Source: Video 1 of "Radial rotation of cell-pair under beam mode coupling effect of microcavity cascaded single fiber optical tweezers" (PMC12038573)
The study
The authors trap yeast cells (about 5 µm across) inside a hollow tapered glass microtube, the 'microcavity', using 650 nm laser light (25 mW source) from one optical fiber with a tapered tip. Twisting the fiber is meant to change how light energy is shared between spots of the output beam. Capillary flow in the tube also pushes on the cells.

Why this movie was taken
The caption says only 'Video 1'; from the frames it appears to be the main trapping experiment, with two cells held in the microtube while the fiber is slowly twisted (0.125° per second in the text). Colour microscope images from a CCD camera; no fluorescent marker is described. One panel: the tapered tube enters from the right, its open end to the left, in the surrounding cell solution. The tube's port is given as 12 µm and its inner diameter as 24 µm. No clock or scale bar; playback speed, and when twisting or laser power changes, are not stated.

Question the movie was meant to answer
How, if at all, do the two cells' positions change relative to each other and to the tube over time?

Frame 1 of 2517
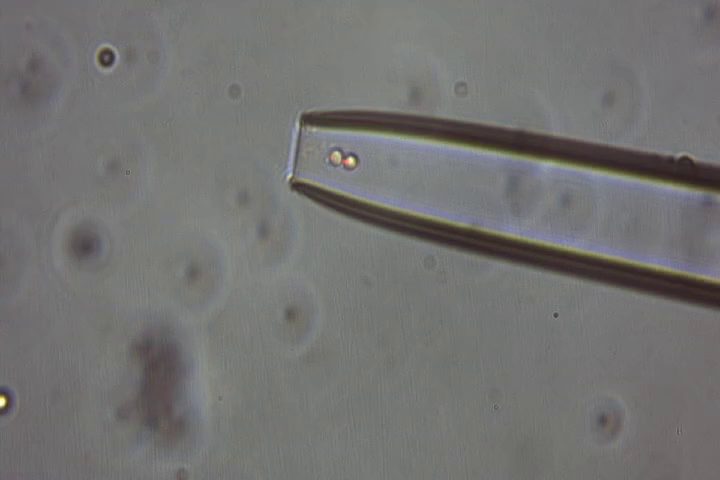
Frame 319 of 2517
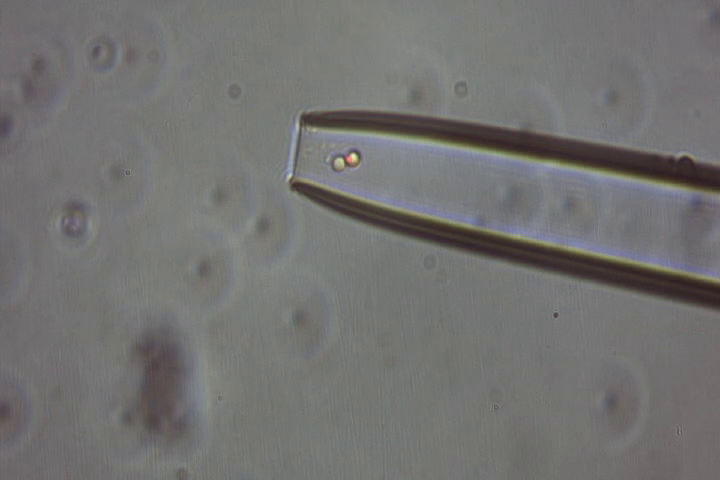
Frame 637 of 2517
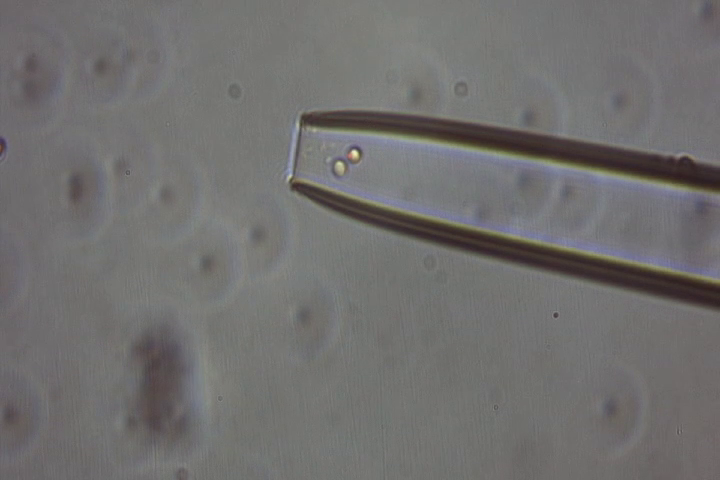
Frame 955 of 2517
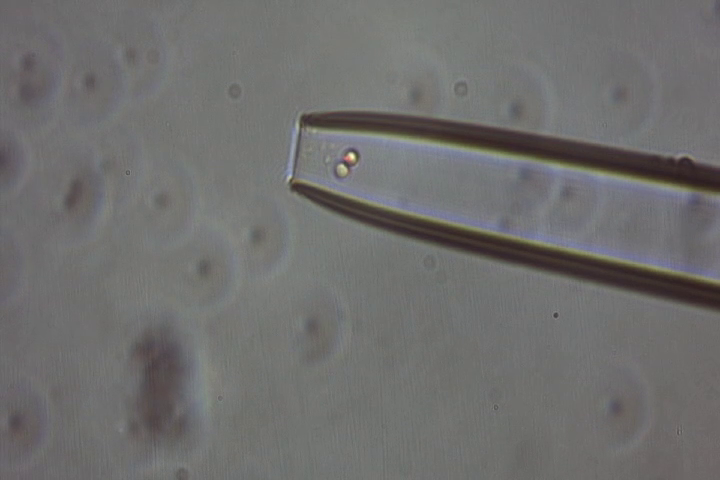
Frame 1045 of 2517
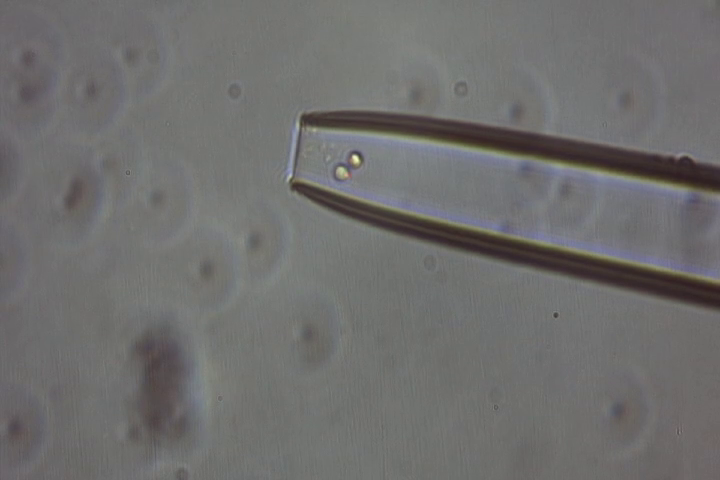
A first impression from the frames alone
The pair may turn far more than the fiber twists. The cells' line turns by a net of about 155°, and their order along the tube swaps. If playback is near real time at 25–30 frames per second (an assumption), 2517 frames last about 84–101 s, so 0.125° per second would twist the fiber only about 10–13°. The pair would then turn more than ten times as far as the fiber, so it could not simply be following a rotating beam. Small changes in beam sharing might instead tip the pair between unstable poses. If the movie is sped up about tenfold, the two angles would be similar and simple following becomes plausible.

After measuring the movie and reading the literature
Cell pair turns five times the fiber twist
In the one pair of trapped yeast cells filmed, the line joining the cells swung about 155° while, going by the paper's own time stamps and stated twist speed, the fiber was twisted only about 30°; the paper already reports this as a 30° twist giving a half-turn, and the movie cannot show that the twist caused it.

The test that matters most cannot be run: there is one movie, one pair, one forward run, and no frame shows twist angle, laser power or time. Whether twist makes the cells turn is therefore the authors' claim, not something seen here.

What is seen is clear. Two yeast cells near the open end of a glass microtube change places: the line joining them turns counter-clockwise by a net 155-157° in 1 of 1 pair. Camera drift, tube tilt and pixel shape do not explain it.

The first reader's size of mismatch was too large. Figure 4 appears to show this movie and stamps it 0-240 s. At 10 frames per real second, 8 of 9 panel angles match my track within 10°. At the stated 0.125° per second the fiber twisted about 30°, so the ratio is near five, not more than ten. The match is imperfect: other nearby rates fit fewer panels, and the last panel shows touching cells where that rate lands on separated ones. The paper states the disproportion itself, 30° of twist for a 180° reversal, explained by light moving between spots of the LP21 beam (Figure 5). The movie falls somewhat short of 180°, reaching at most 164° relative to the tube and ending at 149°.

Faster playback would not rescue simple following. A pattern rotating with the fiber turns cells about the beam axis, as reported for a single yeast cell (PMC7926556). This pair turns across the beam and swaps front and back. That argument is inference.

The paper does not show how uneven the turn is. It advances in 9 of 10 equal windows, but reverses several times; one fall, of 29° within 95 frames, is large. Pose switching is possible: the fastest rise, 46° in 10 s, is near the upper limit of what a smooth ramp with thermal noise gives. Other measures fit the ramp, and small steps are uncorrelated. Purely thermal turning reaches this net angle in 2-4% of simulated runs; it is disfavoured, not excluded. I had compared the wandering with a free pair of 5 µm cells and found similar values, but the tube's stated port size would make the cells about 3.2 µm and raise the free estimate about fourfold. I therefore do not claim that it is thermal.

The observation stands and its core is already in the source. New, at most, is that one pair's angle wanders rather than tracking twist one to one. An untwisted pair and a reversed twist with a clock would settle it.

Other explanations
1. Simple following of a rotating beam: wrong axis (inference), wrong size (30° against 155°); 0.03.
2. Switching between unstable poses (first reader's idea): slow stretches near 48° (frames 700-1130) and 79° (1200-1760), and a 35° rise over 80 frames. Against: increments uncorrelated (lag-1 0.04); dwell unevenness is at the 42nd percentile of a smooth ramp with thermal noise (relaxation 15 s). For: the fastest 10-s rise, 46°, is at the 94th-98th percentile of ramps with relaxation 11-20 s. Neither shown nor excluded; 0.2.
3. Purely thermal turning: simulated free diffusion at D = 0.0028 or 0.0036 rad²/s gives a net of at least 156° in 2% or 4% of runs. Given that net, the scatter about a line is low (10th or 4th percentile) and variance at 32 s is at the 12th or 5th; but variance at 16 s is ordinary (62nd or 31st). Disfavoured, not excluded; 0.12. One trace cannot decide.
4. Flow, laser drift or tube movement: the tube sinks about 19 px and the pair moves some 30 px toward the port over frames 1400-1850, when much of the turn happens. Red-spot brightness does not correlate with turning rate (r = -0.02), but it is a poor power meter. 0.12 as sole cause.

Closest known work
Nearest: PMC12038573 (source, opened) reports the same turn and the same 30° to 180° disproportion. What is left is only the measured, uneven angle course of one pair.
PMC7926556 (opened): twisting a fiber segment carrying LP21 rotates a single yeast cell about the beam axis with the lobes; differs in axis, in one cell not two, and in following.
PMC4263128 (opened): rotating an LP11 mode by spatial light modulator orients single cells about the beam axis.
PMC5451461 (opened): mode pattern turns linearly with twist in polarization-maintaining few-mode fiber; mode coupling spoils it in ordinary few-mode fiber. Optics only.
Seen in search only, not opened: PMC7074902, PMC4753417, PMC7067800.

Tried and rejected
Real-time 25-30 fps playback: rejected by Fig 4 time stamps and panel match.
Using thermal motion as an independent clock: rejected. With 5 µm cells the free-pair estimate is 0.0028 rad²/s (measured 0.0036 at 10/s, 0.009-0.011 at 25-30/s). But the inner gap near the mouth is 63 px; if that is the 12 µm port, cells are about 3.2 µm and the free estimate rises to roughly 0.01, three times the 10/s value and near the 25-30/s values.
Tube tilt as source: rejected, tilt constant; upper-wall correlation failed late in the movie and was replaced by edge fitting.
Red laser spot biasing centroids: green-only tracker agrees.
A relaxation time: poorly fixed; ramps with 5-8 s are too quiet, 11-30 s all fit the scatter.

